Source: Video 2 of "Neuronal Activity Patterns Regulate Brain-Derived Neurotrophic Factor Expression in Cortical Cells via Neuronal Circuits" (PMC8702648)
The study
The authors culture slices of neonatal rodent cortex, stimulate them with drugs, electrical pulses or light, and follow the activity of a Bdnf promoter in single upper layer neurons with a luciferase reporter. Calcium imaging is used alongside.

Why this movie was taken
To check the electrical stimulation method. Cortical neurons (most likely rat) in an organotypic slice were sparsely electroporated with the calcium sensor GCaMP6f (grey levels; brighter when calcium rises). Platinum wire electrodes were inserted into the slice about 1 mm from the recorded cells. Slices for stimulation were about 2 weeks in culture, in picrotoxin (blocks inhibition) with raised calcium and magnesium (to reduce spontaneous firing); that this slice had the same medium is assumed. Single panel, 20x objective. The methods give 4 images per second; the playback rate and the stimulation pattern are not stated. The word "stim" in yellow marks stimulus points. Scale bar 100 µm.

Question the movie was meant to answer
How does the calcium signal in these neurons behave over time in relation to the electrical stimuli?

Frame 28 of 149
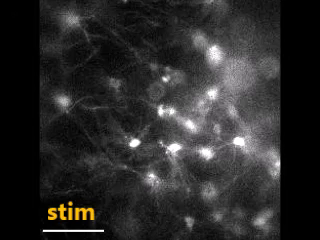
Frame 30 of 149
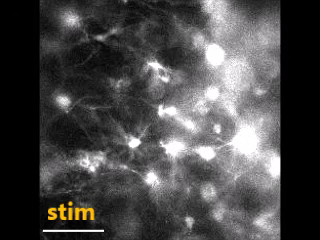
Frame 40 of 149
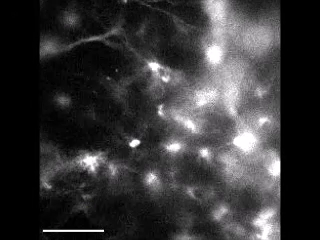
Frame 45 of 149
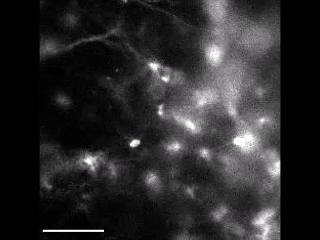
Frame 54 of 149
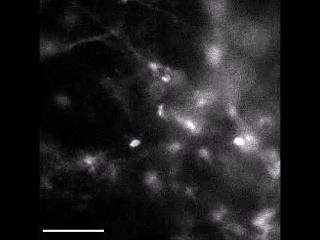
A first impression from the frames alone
Leading neurons respond longer and more strongly in bursts 2 and 3, opposite to the late group. Seen: in burst 1 several small leaders are bright at frames 28 to 30 and largely gone by 34, six frames after onset. In burst 2 the same cells are still clear at frame 81, five frames after onset, and some remain faintly at 85. Burst 3 is similar, with faint remnants at 132. The left-hand and lower central somata reach saturation and hold it far longer in bursts 2 and 3. Inference: firing lasts longer after the first burst, or each cell receives stronger drive. Post-tetanic potentiation or extracellular potassium could contribute. A more speculative link is that the large late-group response in burst 1 helps end firing, for example through adenosine or GABA-B receptors, which picrotoxin does not block. The notes mention stronger peaks but not this longer duration or its inverse relation to the late group.

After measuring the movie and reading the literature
Early neurons respond longest to second shock
In one slice of rodent cortex shocked three times, apparently 10 seconds apart, the late-lighting cells faded from shock to shock, while all 11 early-lighting cells that could be measured (of 18 marked) stayed bright longer at the second shock than at the first, 4 of 6 unclipped small ones by more than a control for stray light could explain, and only two large cells clearly kept the gain at the third.

Against the claim first: early and late cells do not move in opposition across all three bursts, and with one slice and three stimuli, trial scatter cannot be tested. No drug or voltage test exists, so every mechanism is untested.

Three stimuli each set off a wave of calcium. With repeated frames removed, onsets are 40 images apart, or 10 s at 4 images per second. That fits the paper's 0.1 Hz protocol, so each 'burst' is probably the network's reply to one pulse (inferred).

Early cells brighten in the first image; late cells follow two to four images later. Late peaks fall from burst 1 to 2 in 10 of 10 regions; their aggregate drops 57, 27, 18.

I marked 18 early cells; 7 are too clipped to measure. Of the other 11, all last longer in burst 2 than in burst 1, and all are shorter in burst 3 than in burst 2. Four of the 11 have half or fewer of their pixels usable.

To test haze and clipping, I added synthetic cells with an identical response in all bursts. Their width differences centre on zero, with a 95th percentile of at most 0.24 s. Among six unclipped small cells, four exceed this (0.37 to 0.63 s) and two do not. In burst 3 these six return close to burst 1, slightly above it in four and below in two. Their peaks mostly rise little.

Two large left somata behave more as the reader said: peaks at least 60% and 40% higher in burst 2, largely kept in burst 3. Half-widths rise about 50% and 35% once clipped pixels are left out. The lower-central soma agrees only at its rim.

If late cells cut off the leaders, burst 3, with the weakest late group, should have the longest leaders. It does not. Potentiation is possible in the left-middle soma, whose first-image rise increases, but in only 2 of 8 small leaders. Decay slows in burst 2 in some cells, so longer firing and slower calcium removal cannot be separated.

The best account is incomplete recovery after a full discharge, with cell-by-cell and trial-by-trial differences. The nearest paper opened shows a second evoked burst shortened at 5 s; others show delayed, shorter responses and single-cell changes after bursts. The source paper does not separate early from late cells; Fig. S7B shows a larger first response and Fig. 6A nearly equal peaks. What is left as new is small: early cells lengthening at one stimulus while late cells shrink, in one slice.

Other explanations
1. Artefact of haze, clipping or frame repeats as the whole cause: about 5%. The injection control shows haze and clipping leave the width difference centred on zero, and 4 of 6 unclipped cells exceed its 95th percentile. It may explain (199,37), (268,66) and part of the size in the large somata.
2. Late-group activity ends leader firing (GABA-B, adenosine): about 8%. FOR: in burst 1 leaders peak or begin to fall near the late rise at 0.75 s; late rise is later in burst 2. AGAINST: burst 3 has the weakest late group, yet early cells are shorter than in burst 2 in 11 of 11. No blocker was used.
3. Depolarization block of early cells in burst 1: about 8%. FOR: left-middle soma stops rising at 0.75 s in burst 1. AGAINST: no voltage record; does not predict the shortening in burst 3.
4. Post-tetanic potentiation or extracellular potassium: about 15% as a contribution, not exclusive. FOR: first-image rise grows in the left-middle soma (73/87/127) and in 2 of 8 small leaders. AGAINST: flat or falling in 6 of 8; lengthening mostly fades by burst 3; no tetanus if 0.1 Hz pulses were given.
5. Residual calcium, slower calcium removal or sensor nonlinearity: about 10%. FOR: decay slows in burst 2 in some cells; baseline of the lower-central rim rises 13/18/24 and of the left-middle soma to 31.9 before burst 3. AGAINST: left somata baselines before bursts 1 and 2 match (26.7/27.8; 11.6/11.7).
6. Unequal stimuli: about 5%. Methods give fixed 300 µA, 1 ms pulses and labels are equal, but this movie's pattern is not stated.

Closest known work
Nearest: PMC4446271 (passages read): hippocampal microcultures; one stimulus evokes a burst of 1-4 s, a second at 5 s is markedly shorter, no change beyond 35 s. Same: single-stimulus bursts altered by a recent one, like the late group. Differs: electrode recording of small hippocampal networks; no cells that lengthen.
PMC3240185 (opened): cortical cultures on electrode arrays; response length grows and delay falls with time since the last burst, also with GABA-A blocked. Same: delayed, weaker late recruits. Differs: network level, dissociated cells.
PMC11555060 (passages read): single cultured cortical neurons change response latency after network bursts, most prolonged, few shortened. Same: cell-by-cell change. Differs: latency, not duration; optogenetic.
PMC5567348 and PMC3704672 (opened): leader neurons respond more strongly and earlier. Differs: no change over successive stimuli shown.
PMC3795681 (passages read): bicuculline-treated cortical cultures; depression, facilitation and adaptation; later events in a series weaker.
PMC13565759 (search opening only): GABA-B and discharge termination; bears on rival 2 only.
Left as new: in one slice, early cells lengthen at the second stimulus while late cells shrink. Nine searches found no report of this pairing.

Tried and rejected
Raw brightness comparison: late-group haze lengthens apparent widths in burst 1. Pixelwise half-width map without background removal: weak, 1.96/2.01/1.69 s, dominated by haze and blurred neurites. Disc-minus-annulus in saturated central cells: false dips; template fit also fails there, 7 of 18 ROIs. Claim that first-image rise is flat in the small leaders: narrowed to 5 of 8. Claim that decay is unchanged: narrowed to the left somata. Matching to Fig. 6A: similar protocol, but onset time and relative peaks differ, so not claimed as the same recording. Inverse relation over all three bursts: rejected.

